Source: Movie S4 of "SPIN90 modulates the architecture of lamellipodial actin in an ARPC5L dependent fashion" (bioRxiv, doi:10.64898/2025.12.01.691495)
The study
The Arp2/3 complex nucleates actin filaments and exists in several versions, some containing the subunit ArpC5L and others ArpC5. SPIN90 is an Arp2/3 activator known to drive formation of linear rather than branched filaments. The authors study the two with purified proteins and in B16-F1 mouse melanoma cells, which form large lamellipodia.

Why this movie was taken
It pairs with a movie of full-length SPIN90. A live B16 cell on laminin carries NeonGreen on ArpC5L at its endogenous locus (green; some ArpC5L is untagged) and overexpresses Ruby-SPIN90-Nter (magenta), a truncated SPIN90 lacking the C-terminal region that binds Arp2/3. Left: merge; middle: ArpC5L alone; right: SPIN90-Nter alone, the latter two with inverted intensity (dark = more signal). Small cyan circles are the authors' marks. Instant SIM, one frame per second, clock 00:00 to 00:14. Scale bar length not stated. The written legend says Ruby-SPIN90, but the frame labels and main text say Nter.

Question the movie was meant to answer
Where are ArpC5L and truncated SPIN90 in the lamellipodium, does either change position over time, and do they behave alike?

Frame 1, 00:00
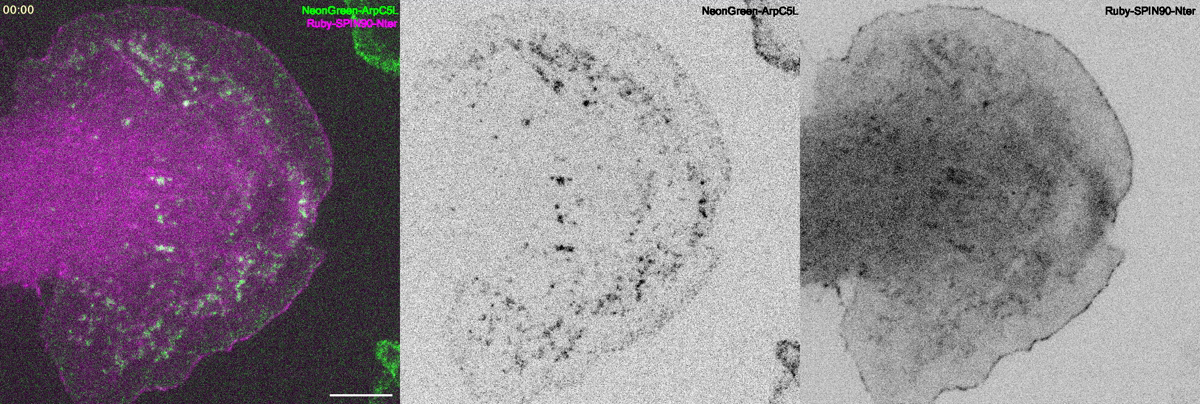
This B16-F1 melanoma cell is spread on laminin behind a broad, fan-shaped lamellipodium, a thin sheet of actin that pushes the membrane outward. In such sheets, the WAVE complex activates Arp2/3 at the membrane. Arp2/3 nucleates branches there, becomes built into the network and is normally carried rearward with it as new actin assembles at the front. SPIN90 instead activates Arp2/3 to start linear filaments, using its C-terminal region. The Nter fragment lacks that region but keeps the N-terminal SH3 domain, which is implicated in placing SPIN90 in the cell [PMC12618257], so it tests whether SPIN90 can reach and hold its place without binding Arp2/3 directly.

The two proteins already occupy different places. SPIN90-Nter lines the extreme edge as a thin, uneven rim, so Arp2/3 binding does not seem necessary for getting there; a membrane or tip-complex partner of the N terminus probably recruits it. Its haze over the cell body is probably soluble protein in thicker cytoplasm. ArpC5L instead forms a broader, fainter band that begins just behind the rim, as expected if Arp2/3 enters the actin network at the front, and it is concentrated in puncta farther back, possibly actin patches on endocytic or endosomal membranes. Some of these puncta have weak SPIN90-Nter counterparts. A cleft interrupts the front, where the sheet may be folding or retracting; a SPIN90-Nter-rich ridge with strong ArpC5L puncta abuts it. One frame cannot show whether either protein flows.

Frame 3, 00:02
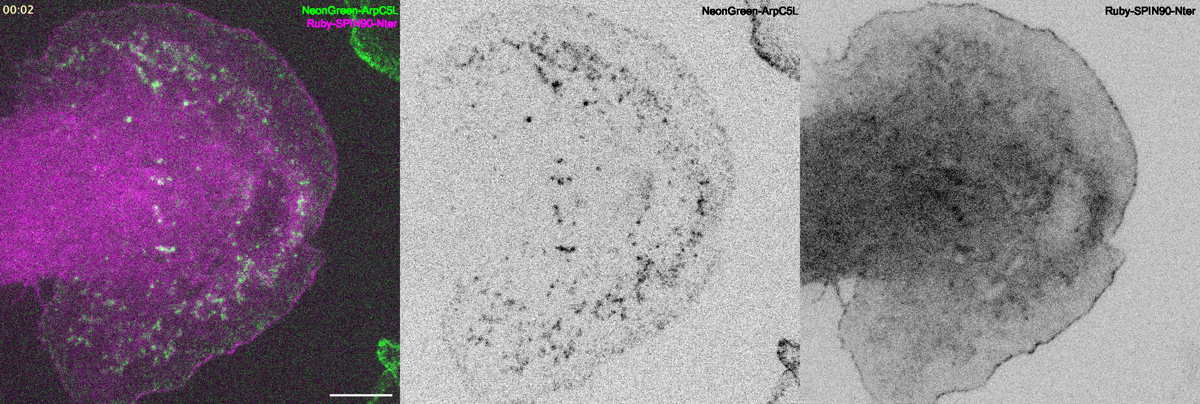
The cell is pushing its lamellipodium forward on both sides of the cleft, but unevenly: the front above the cleft advances fastest, most of all right beside the cleft, while the opposite lobe gains roughly two thirds as much. Actin assembly is therefore outpacing retrograde flow along both stretches, by a smaller margin in the lobe. Beside the cleft, a thin new sheet begins to emerge in front of the dense SPIN90-Nter ridge, which stays behind as the membrane leaves it.

The SPIN90-Nter rim moves out with the advancing membrane and stays thin, with no trail left in the network behind it. That fits a protein held at the membrane or tip, or exchanging rapidly there, rather than one built into the actin. The larger ArpC5L puncta behind the front, including the row in the cell interior, mostly hold position and only fluctuate in intensity, so they are not swept along by fast flow. The fainter ArpC5L in the sheet is too grainy to follow spot by spot over two seconds.

A SPIN90-Nter-poor patch near the cleft has become clearer, with ArpC5L puncta along its borders; it may be a thinning of the cell or a fold changing shape.

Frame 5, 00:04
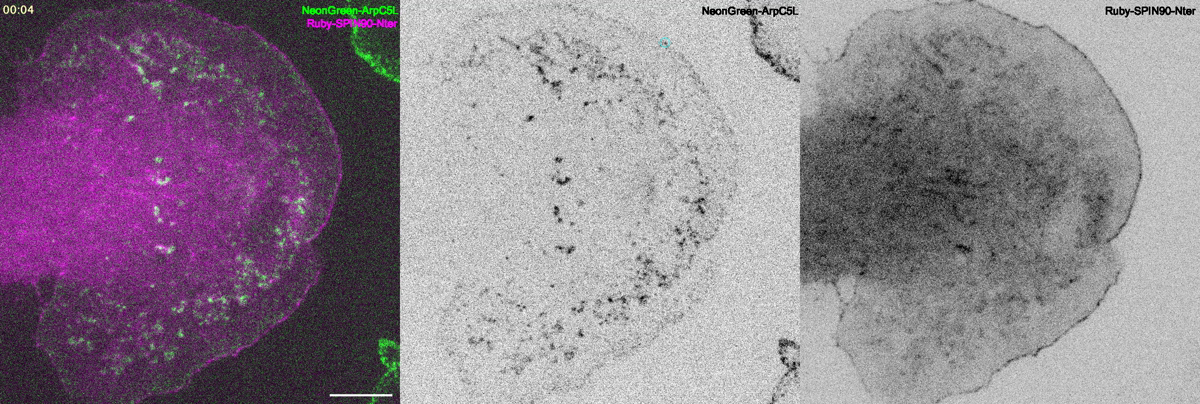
The cell keeps protruding on both sides of the cleft. The stretch right beside the cleft now bulges outward as a thin sheet in front of the older, denser ridge, and most of the opposite lobe advances at a similar pace; only the lobe's corner, facing the cleft, draws back and rounds off slightly. Assembly and retraction thus seem to be balanced locally at the cleft rather than differently across the whole of each side.

Along the bulging stretch, the SPIN90-Nter rim becomes more continuous right up to the cleft, still thin and still at the membrane, while the lobe's cleft-facing wall carries little rim. The fragment may be recruited to actively protruding edge, although a membrane turned more upright would also look brighter. ArpC5L has no equally sharp rim, only the faint, broader band behind the membrane; its interior puncta again stay in place. The authors have now marked a faint ArpC5L spot within that band, just behind the front, where rearward flow could be tested, but a single position cannot show it.

The SPIN90-Nter-poor patch fills slightly at its end away from the cleft and opens a little toward the cleft, so it shifts rather than closes. That is more consistent with a change in local cell thickness or a fold than with stable exclusion.

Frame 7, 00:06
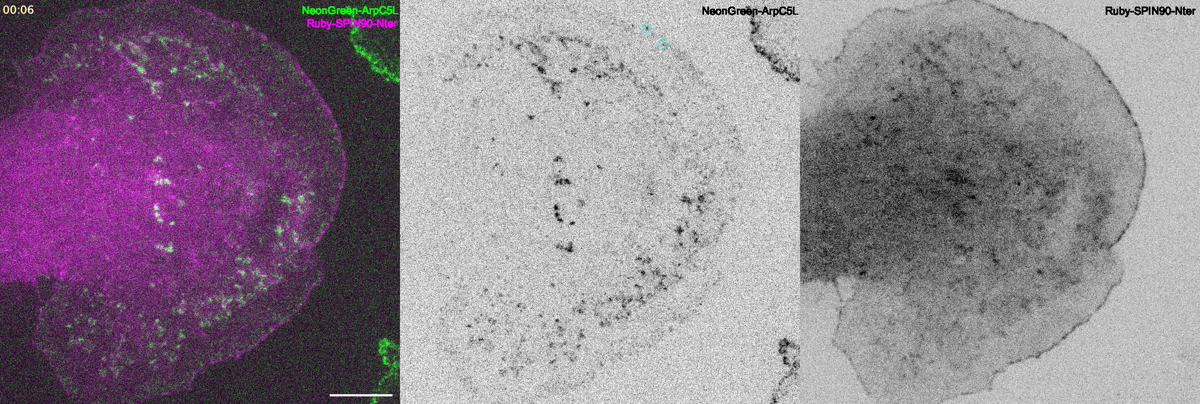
The lamellipodium is still protruding on both sides of the cleft, and its two labelled proteins may be starting to separate. The SPIN90-Nter rim moves outward with the membrane in each second and stays thin. The marked ArpC5L spot just behind the front shifts slightly toward the cell body in both seconds, by about as much in all as the membrane beside it gains. That is the direction expected for Arp2/3 built into a rearward-flowing network, but each step is close to the grain of the image. A second ArpC5L spot, now marked near the edge, gives another test.

Deeper in the cell, the ArpC5L row stays put. At its cluster nearest the cleft-side lobe, the overlapping SPIN90-Nter streak, which had briefly brightened at 00:04, drops back to about its earlier level while ArpC5L persists. The rest of the SPIN90-Nter image stays equally sharp, so local exchange of the fragment is more likely than a focus change, though so brief a flicker could also be noise.

The SPIN90-Nter-poor patch persists as a narrower band between the cell body and the fading ridge.

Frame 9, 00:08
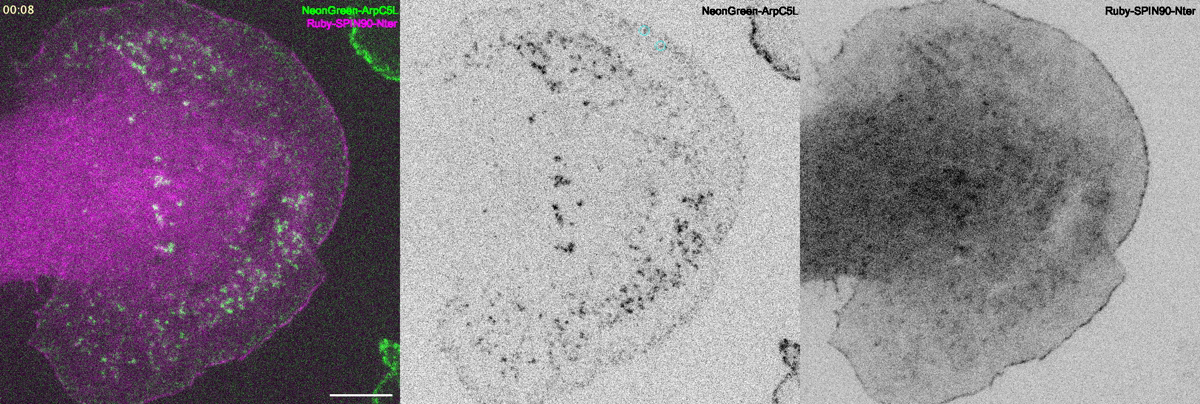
The front keeps protruding while the two marked ArpC5L spots above the cleft drop behind it. Their paths are jittery: one jumps toward the cell body and then comes partly back, the other first slides along the edge and then moves inward. Over the two seconds, however, both end up nearer the cell body by a similar amount. For one spot this equals the local advance of the membrane, and for the other it exceeds it, so rearward movement accounts for at least half of the widening gap. That fits Arp2/3 built into an actin network whose assembly is divided between protrusion and retrograde flow, although single steps remain near the image grain.

The SPIN90-Nter rim instead stays at the moving membrane and leaves no trail, so the two proteins behave differently.

In the interior, many small SPIN90-Nter puncta blur into the haze in the last second, while ArpC5L puncta remain distinct. Rapid unbinding is possible, but such widespread, simultaneous softening, with a fainter rim along the front, more likely reflects a focus change in that channel.

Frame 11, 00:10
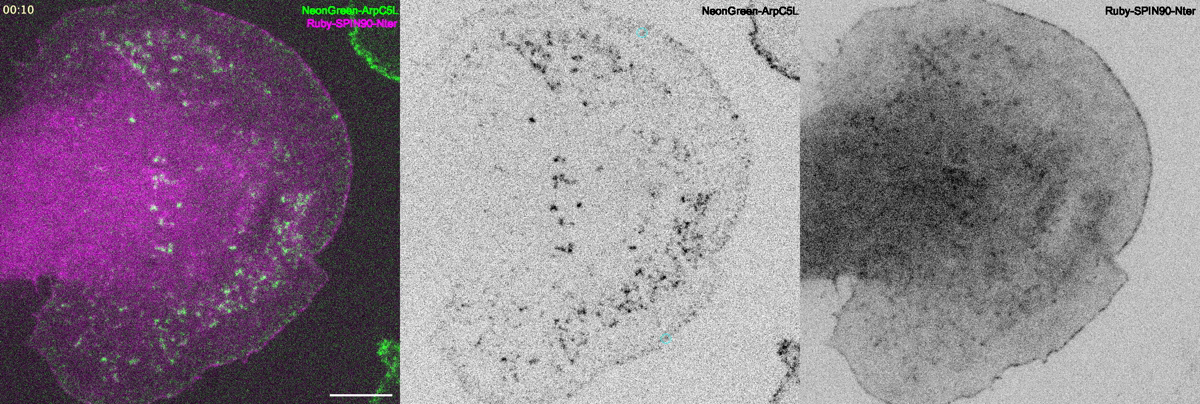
The lamellipodium keeps advancing while ArpC5L spots on both sides of the cleft move toward the cell body, which makes rearward flow more convincing. The remaining marked spot above the cleft shifts inward in each second. A newly marked spot on the opposite lobe also steps inward, away from a different stretch of edge, so a drift of the whole cell would not explain both. The steps are still small, and the first-marked upper spot loses its mark after one more inward step, by which time it has faded into the noise, perhaps because that Arp2/3 dissociated or bleached.

SPIN90-Nter stays in its thin rim at the advancing membrane, without moving inward alongside ArpC5L. Its interior puncta sharpen a little again at 00:09, supporting a focus fluctuation rather than widespread unbinding. The interior ArpC5L row holds position, so those puncta are probably not coupled to the flowing lamellipodial network. They are remodelled in place instead: a faint, diffuse spot beside the row tightens into a compact, bright punctum without moving, as local actin assembly or clustering of Arp2/3 would do.

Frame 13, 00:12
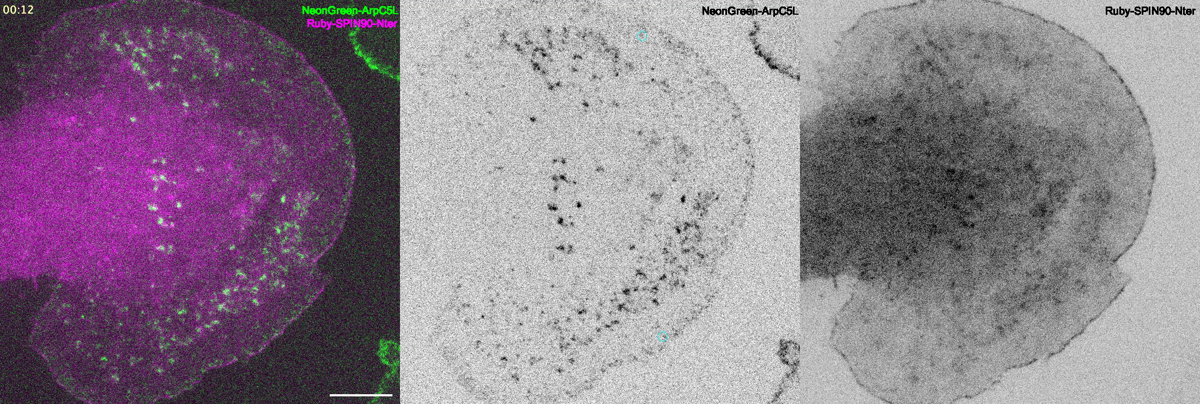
Protrusion and rearward flow continue together on both sides of the cleft, with the edge now advancing more slowly than in the first seconds. Above the cleft, the marked ArpC5L spot shifts toward the cell body in each second, by more than the membrane next to it gains. A spot tracked in the same direction for this long fits Arp2/3 built into a flowing actin network. The spot in the opposite lobe is less regular: it steps inward, then mostly sideways along the edge, while its margin still advances, though less than the front above the cleft. Its net motion is inward, but the irregular path may reflect tracking noise or local shear in the network, so on its own it supports flow only weakly.

The SPIN90-Nter rim advances with the membrane and stays thin, so the fragment still behaves as a membrane-edge protein.

On the inner border of the SPIN90-Nter-poor patch, the fragment gathers into a compact cluster. ArpC5L is not raised at that spot; its nearest hazy cluster lies beside it and was already there. A small ruffle or fold thick enough to brighten everything should have raised both signals, so local gathering of the fragment is possible, although a cluster this brief could also be noise or uneven cytoplasm.

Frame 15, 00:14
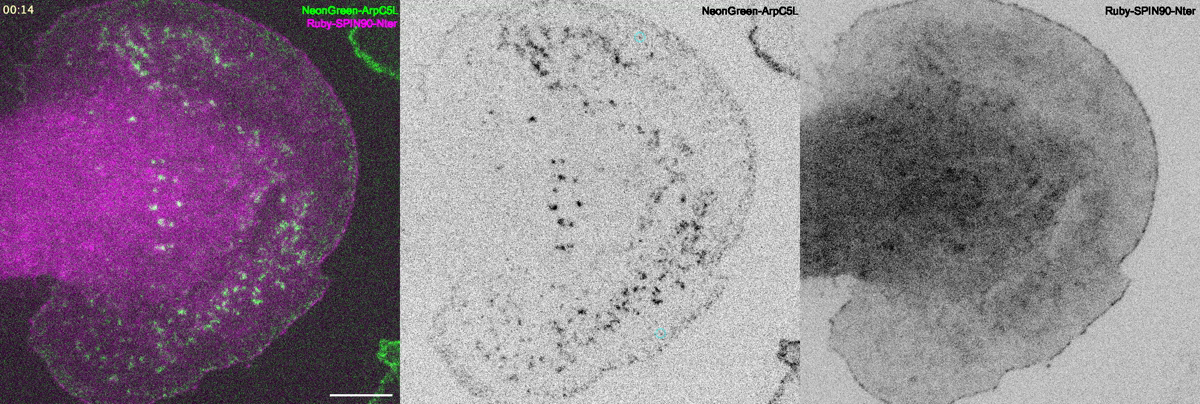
The lamellipodium ends the movie still advancing on both sides of the cleft while its ArpC5L falls behind. The marked spot above the cleft keeps moving inward by a similar small step in each second. The spot in the opposite lobe moves inward more clearly, mostly in the first second, while its margin advances only a little. Its rearward flow is therefore better supported than before, and both tracks fit Arp2/3 carried in the actin network. ArpC5L still forms its faint, dotted band just behind the membrane even though the marked spots have left it, so Arp2/3 is probably being incorporated there afresh before flowing back.

The SPIN90-Nter rim stays thin on the moving membrane throughout, except that the lobe's cleft-facing wall carries almost none. Its N terminus thus appears sufficient for edge localization without direct Arp2/3 binding, but whether that binding makes SPIN90 flow needs the full-length movie.

Beside the SPIN90-Nter-poor patch, the fragment's cluster loosens into short streaks, while the neighbouring ArpC5L cluster stays in place and becomes slightly brighter and more grainy. A settling fold could explain this, as could local actin assembly. The interior ArpC5L row remains fixed.

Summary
The B16-F1 cell pushes its front outward by assembling a thin actin sheet, in which Arp2/3 normally nucleates branches near the membrane. From 00:00 to 00:14, both sides of the cleft advance: the opposite lobe gains about two thirds as much as the fastest front above the cleft, and both slow toward the end. Only the lobe's corner briefly draws back. Beside the cleft, a new thin sheet grows out in front of a dense ridge, which fades. SPIN90-Nter forms a thin rim that keeps pace with the advancing membrane and leaves no trail, as expected for a protein held or rapidly exchanging at the edge. ArpC5L forms a broader, faint, dotted band just behind the membrane from the start, and scattered spots within the sheet. The authors' marked spots move toward the cell body: above the cleft from 00:04, and in the opposite lobe from 00:09. This fits Arp2/3 built into a flowing network. For these spots, rearward movement contributes more to the widening gap than the local membrane advance does. Larger ArpC5L puncta in the interior stay in place, so they are probably not coupled to that flow.

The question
The two proteins do not behave alike. ArpC5L lies in a band behind the edge and through the lamellipodium, with larger puncta farther back. The marked sheet spots move rearward relative to the substrate (00:04 to 00:14), and the ArpC5L pattern in the sheet as a whole shifts the same way on both sides of the cleft, at roughly half the speed of the advancing edge. SPIN90-Nter stays at the extreme edge and moves only outward with it (compare 00:00, 00:08 and 00:14); its pattern in the sheet shows no consistent rearward shift. The movie answers the location question clearly and supports the difference in motion well, although single ArpC5L steps are near the image grain, few spots are marked, and some ArpC5L is untagged. Direct Arp2/3 binding through the C terminus seems unnecessary for edge localization, although endogenous SPIN90 could help recruit the fragment. In the companion movie of full-length SPIN90, the marked SPIN90 spots do move inward, as Arp2/3 binding would predict; the comparison rests on different cells and a few spots.

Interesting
1. The interior ArpC5L row keeps its place throughout but is remodelled in place: some clusters dim, and a faint spot beside the row tightens into a bright punctum around 00:08 to 00:10. It may mark actin on endosomes or at adhesions. I am confident of its stability but not its identity; endosome, WASH and paxillin markers could distinguish these.

2. The SPIN90-Nter rim lines both advancing fronts and spreads along the stretch beside the cleft as it bulges, yet is weak or missing on the lobe's cleft-facing wall and its slowly advancing corner. Its recruitment may therefore follow local protrusion or the tip complex that drives it, rather than plain membrane. I am only moderately sure, since membrane tilt affects brightness and the edge is hard to trace at the corner. Edge-velocity maps with a membrane marker, photobleaching recovery and SH3 mutants would test this.

3. A SPIN90-Nter-poor patch near the cleft becomes an elongated band by 00:14, with ArpC5L puncta nearby. It could be a fold, a thin region or a boundary between mechanically separate networks. My confidence is low; a volume dye, z-stacks and actin speckle tracking would separate these.

